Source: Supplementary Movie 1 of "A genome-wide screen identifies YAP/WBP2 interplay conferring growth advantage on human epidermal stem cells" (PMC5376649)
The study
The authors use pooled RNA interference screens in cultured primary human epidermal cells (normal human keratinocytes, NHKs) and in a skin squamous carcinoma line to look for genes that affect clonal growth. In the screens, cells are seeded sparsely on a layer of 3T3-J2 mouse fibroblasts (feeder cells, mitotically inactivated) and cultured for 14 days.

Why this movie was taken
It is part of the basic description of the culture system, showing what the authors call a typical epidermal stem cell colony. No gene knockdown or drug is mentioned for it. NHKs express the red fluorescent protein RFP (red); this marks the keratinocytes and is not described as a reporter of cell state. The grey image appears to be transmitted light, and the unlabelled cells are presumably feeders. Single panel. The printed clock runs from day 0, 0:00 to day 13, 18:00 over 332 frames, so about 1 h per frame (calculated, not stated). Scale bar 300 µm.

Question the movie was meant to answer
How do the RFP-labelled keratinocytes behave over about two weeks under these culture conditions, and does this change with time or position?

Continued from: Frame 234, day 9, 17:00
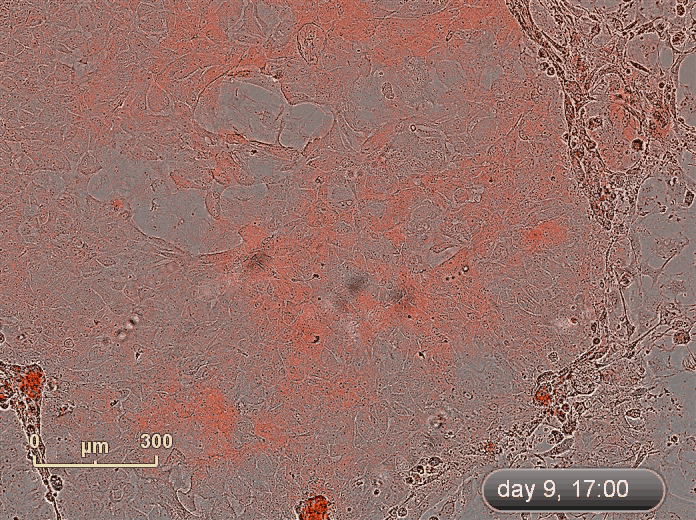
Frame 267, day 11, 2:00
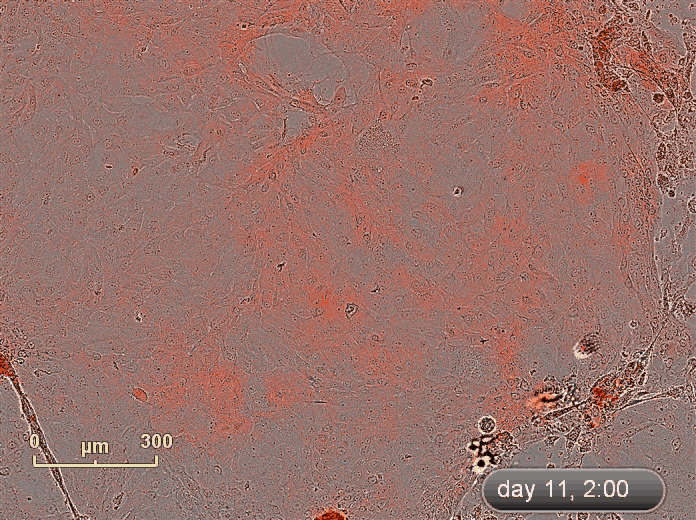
The fused colony comes to a near standstill, then abruptly resumes movement after what looks like an external disturbance. Through day 10, 18:00 its interior neither expands nor contracts and local movement falls below 1 µm per hour. The lower-left smooth area breaks into irregular pockets from about day 10, 10:00 and is gone by the end, while the upper pair shrinks to one area and a small slit, so these are not permanent cell territories; gaps or very thin cells being displaced would fit.

Between 22:00 and 23:00 the whole field, feeders included, jumps about 80 µm and loose refractile clumps appear. Immediately afterwards the sheet flows locally at tens of micrometres per hour, the left feeder knot and right margin move apart, interior landmarks separate by roughly 10%, and elongated RFP-positive keratinocytes line up around the remnants. In the study's movie of abortive colonies the same jump and renewed movement occur at the same hour, so the trigger is probably shared, most simply a medium change; starved colonies elsewhere lose collective motion (PMC6904747). Collapse of the lower-right feeder belt coincides and may help locally, but cannot explain both cultures. Division alone would not produce such a sudden change.

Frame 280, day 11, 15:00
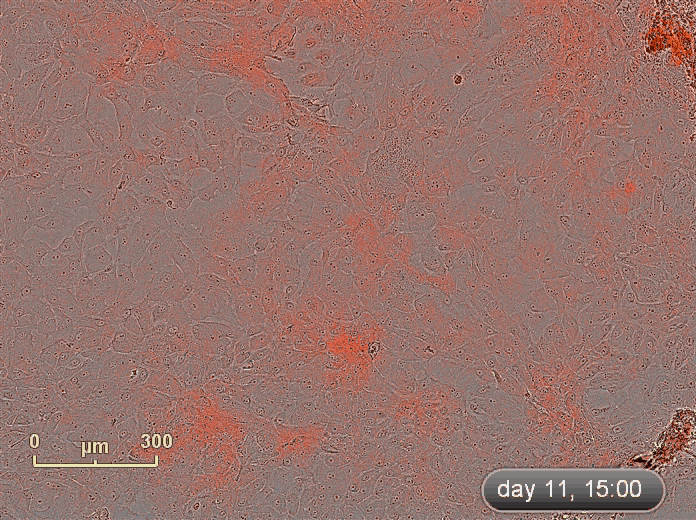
The fused colony keeps spreading and rearranging for many hours, so its reawakening is sustained and fits a lasting response to renewed medium. The left feeder belt has passed out of view by 11:00 while the right knot and lower-right clump move outward over 100 µm. Landmarks inside the sheet also separate by roughly 10-15%, beyond the shared shifts of the field. Local flow is fastest early and largely subsides after about 12:00. Many keratinocytes, especially toward the left, now look broader, with clear outlines and nucleoli. Cell enlargement, from stretch, growth stimulation or early differentiation, therefore probably adds to any division, which remains unresolved.

The last upper smooth area shrinks and fills between about 8:00 and 11:00 with nucleated, RFP-positive cells, and its small slit disappears too. That further supports a gap or displaced thin cell over a stable cell territory.

RFP concentrates into discrete patches, one strengthening steadily beside the dark refractile cell as its surroundings pale. Local thickening, unequal thinning or differing expression could each explain this.

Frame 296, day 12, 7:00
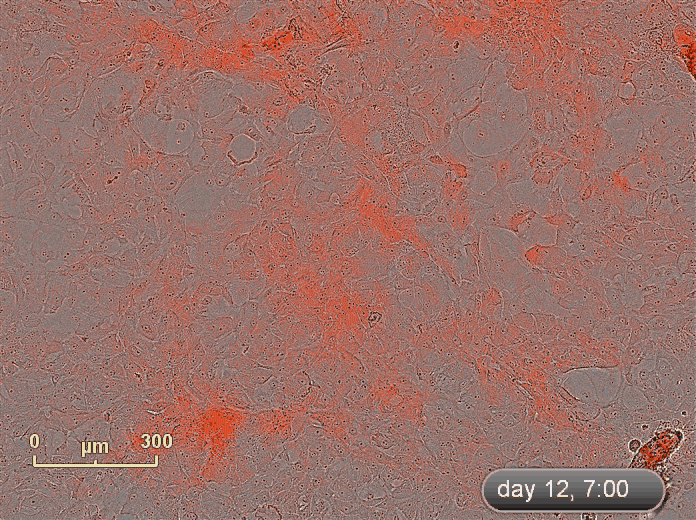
The fused colony stops spreading as a sheet and separates into crowded and flattened regions. The dark refractile cell and a dark body above it move together by about 80 µm while their separation stays nearly constant, so this is bulk drift of the middle and upper sheet. The lower-right clump stays near its place and rounds up, as if its last attachments are released.

Pale, smooth areas return, so their earlier filling was not a final state. Several, about 100-150 µm across, are rounded with a visible nucleus, which favours very large, flat cells here, probably differentiating keratinocytes, over the gaps I preferred earlier. A sharply bordered lower-right area grows from about 18:00 and lacks a clear nucleus, so it could be a gap or a fluid-filled blister. Another begins as a granular crescent and closes into a roughly 65 µm ring, perhaps a vacuole or a separating differentiated cell.

RFP-rich keratinocytes form bands between these areas, consistent with local crowding or stratification. No division is resolved.

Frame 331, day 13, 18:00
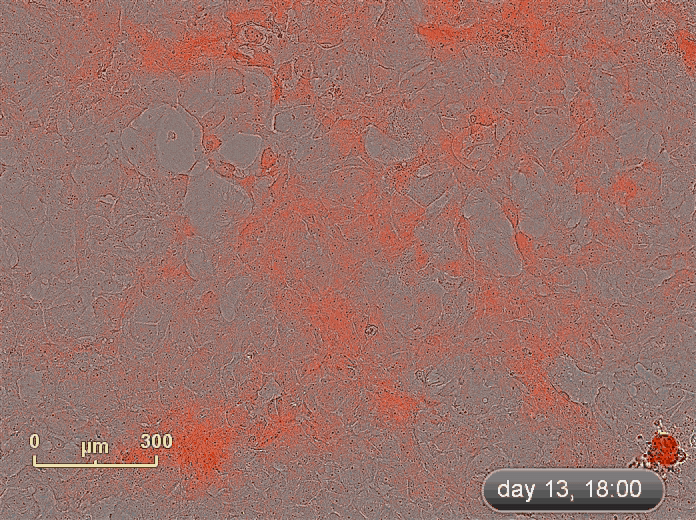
The fused colony has stopped expanding and settles into local remodelling: over 35 hours the dark refractile cell moves only about 30 µm, and movement between neighbouring regions falls from about 3 µm per hour to less than 1, as low as in the day 10 standstill. Crowding, differentiation or medium being used up again could quiet it, though cell turnover is not resolved.

Pale areas change shape and push neighbours aside. The upper-left one keeps its nucleus while its border sharpens at about 170 µm, supporting a very large, probably differentiated keratinocyte. An oval about 200 µm long at right lacks an obvious nucleus, so a fluid pocket or gap remains possible. RFP-rich cells narrow into strips between and around these areas, probably thickened by compression.

The ring shrinks inside a pale area to a granular spot by day 13, 0:00, then vanishes. This weakens my separating-cell reading; a collapsing vacuole or degenerating cell centre fits better. The lower-right area loses its smooth outline, as if deflating or being covered, and a nucleated area at upper right shrinks as RFP-positive cells encroach.

The lower-right clump rounds into a compact, RFP-bright ball. Growth has thus given way to local reshaping.

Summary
Human keratinocytes and arrested mouse feeders share one surface. Early on, bright RFP-positive cells appear singly, crawl, reshape or disappear. Meanwhile a weakly labelled group beside a feeder knot becomes a cohesive island at least 75 by 90 µm by day 3, 5:00, about 250 µm by day 4, 10:00, 750 µm by day 6, 8:00 and 900 µm by 16:00. Interior landmarks separate along with the margin at about 3% in area per hour on day 6, so the whole sheet enlarges. Its nuclei become sparser but far more numerous, so division and cell spreading both contribute; I resolved no mitosis and could not trace the founder.

The colony compresses feeders into belts, as such colonies are known to push feeders aside (PMC5801505). The belts break around day 7, their remnants ball up, and the colony merges with a second sheet. The interior then stops expanding by about day 8, 15:00, while the outskirts still move out at about 4-5 µm per hour to day 9. By day 10 almost everything is still. Movement restarts abruptly between day 10, 22:00 and 23:00, with a jump of the whole field, and the sheet fills the view before quieting again from day 12, with RFP-rich bands between pale, flat areas.

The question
The movie answers it partly. Keratinocyte behaviour clearly changes with time: single motile cells beside a small island (day 3, 5:00), an expanding colony (day 6, 16:00), fusion and feeder displacement (day 7), standstill (day 10), revival (day 11), then a field-filling, uneven sheet (day 13, 18:00).

Position matters too. On day 6 expansion runs throughout the sheet; on days 8-9 it continues only toward the edge. Late differences are local patches, not a clear centre-edge gradient. The outer edge leaves view, so final colony size and late edge behaviour are unknown. One field, unresolved divisions and RFP that does not report state mean that stemness, proliferation and differentiation cannot be separated.

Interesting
1. The brightest early cells do not evidently found the large, dim colony; the mid-field one stays apparently single until overtaken, and a brighter group at upper right makes only about ten cells before dispersing or dimming. In the study's movie of abortive colonies, bright cells make broad patches of few, enlarged cells. Division may dilute RFP, or strong expression may accompany limited growth. The contrast is fairly certain, its cause is not. Lineage tracking from plating, with a nuclear label and EdU, would test this.

2. Growth and motion stall by day 10 and revive at day 10, 23:00, at the same hour as in the abortive-colony movie. A medium change is the simplest explanation but is not stated. I am confident of the shared timing and moderately confident of the cause. Feeding on different days, or returning used medium, would test it; cutting a feeder belt would show whether feeders also restrain the margin.

3. Pale areas of 100-200 µm fill by day 11, then others appear by day 12, some with a nucleus, between RFP-rich bands. They may mix differentiated keratinocytes, gaps and fluid pockets. Their return is clear, their identity uncertain. Confocal sections with involucrin, keratin 14 and a mouse-specific marker would separate these.

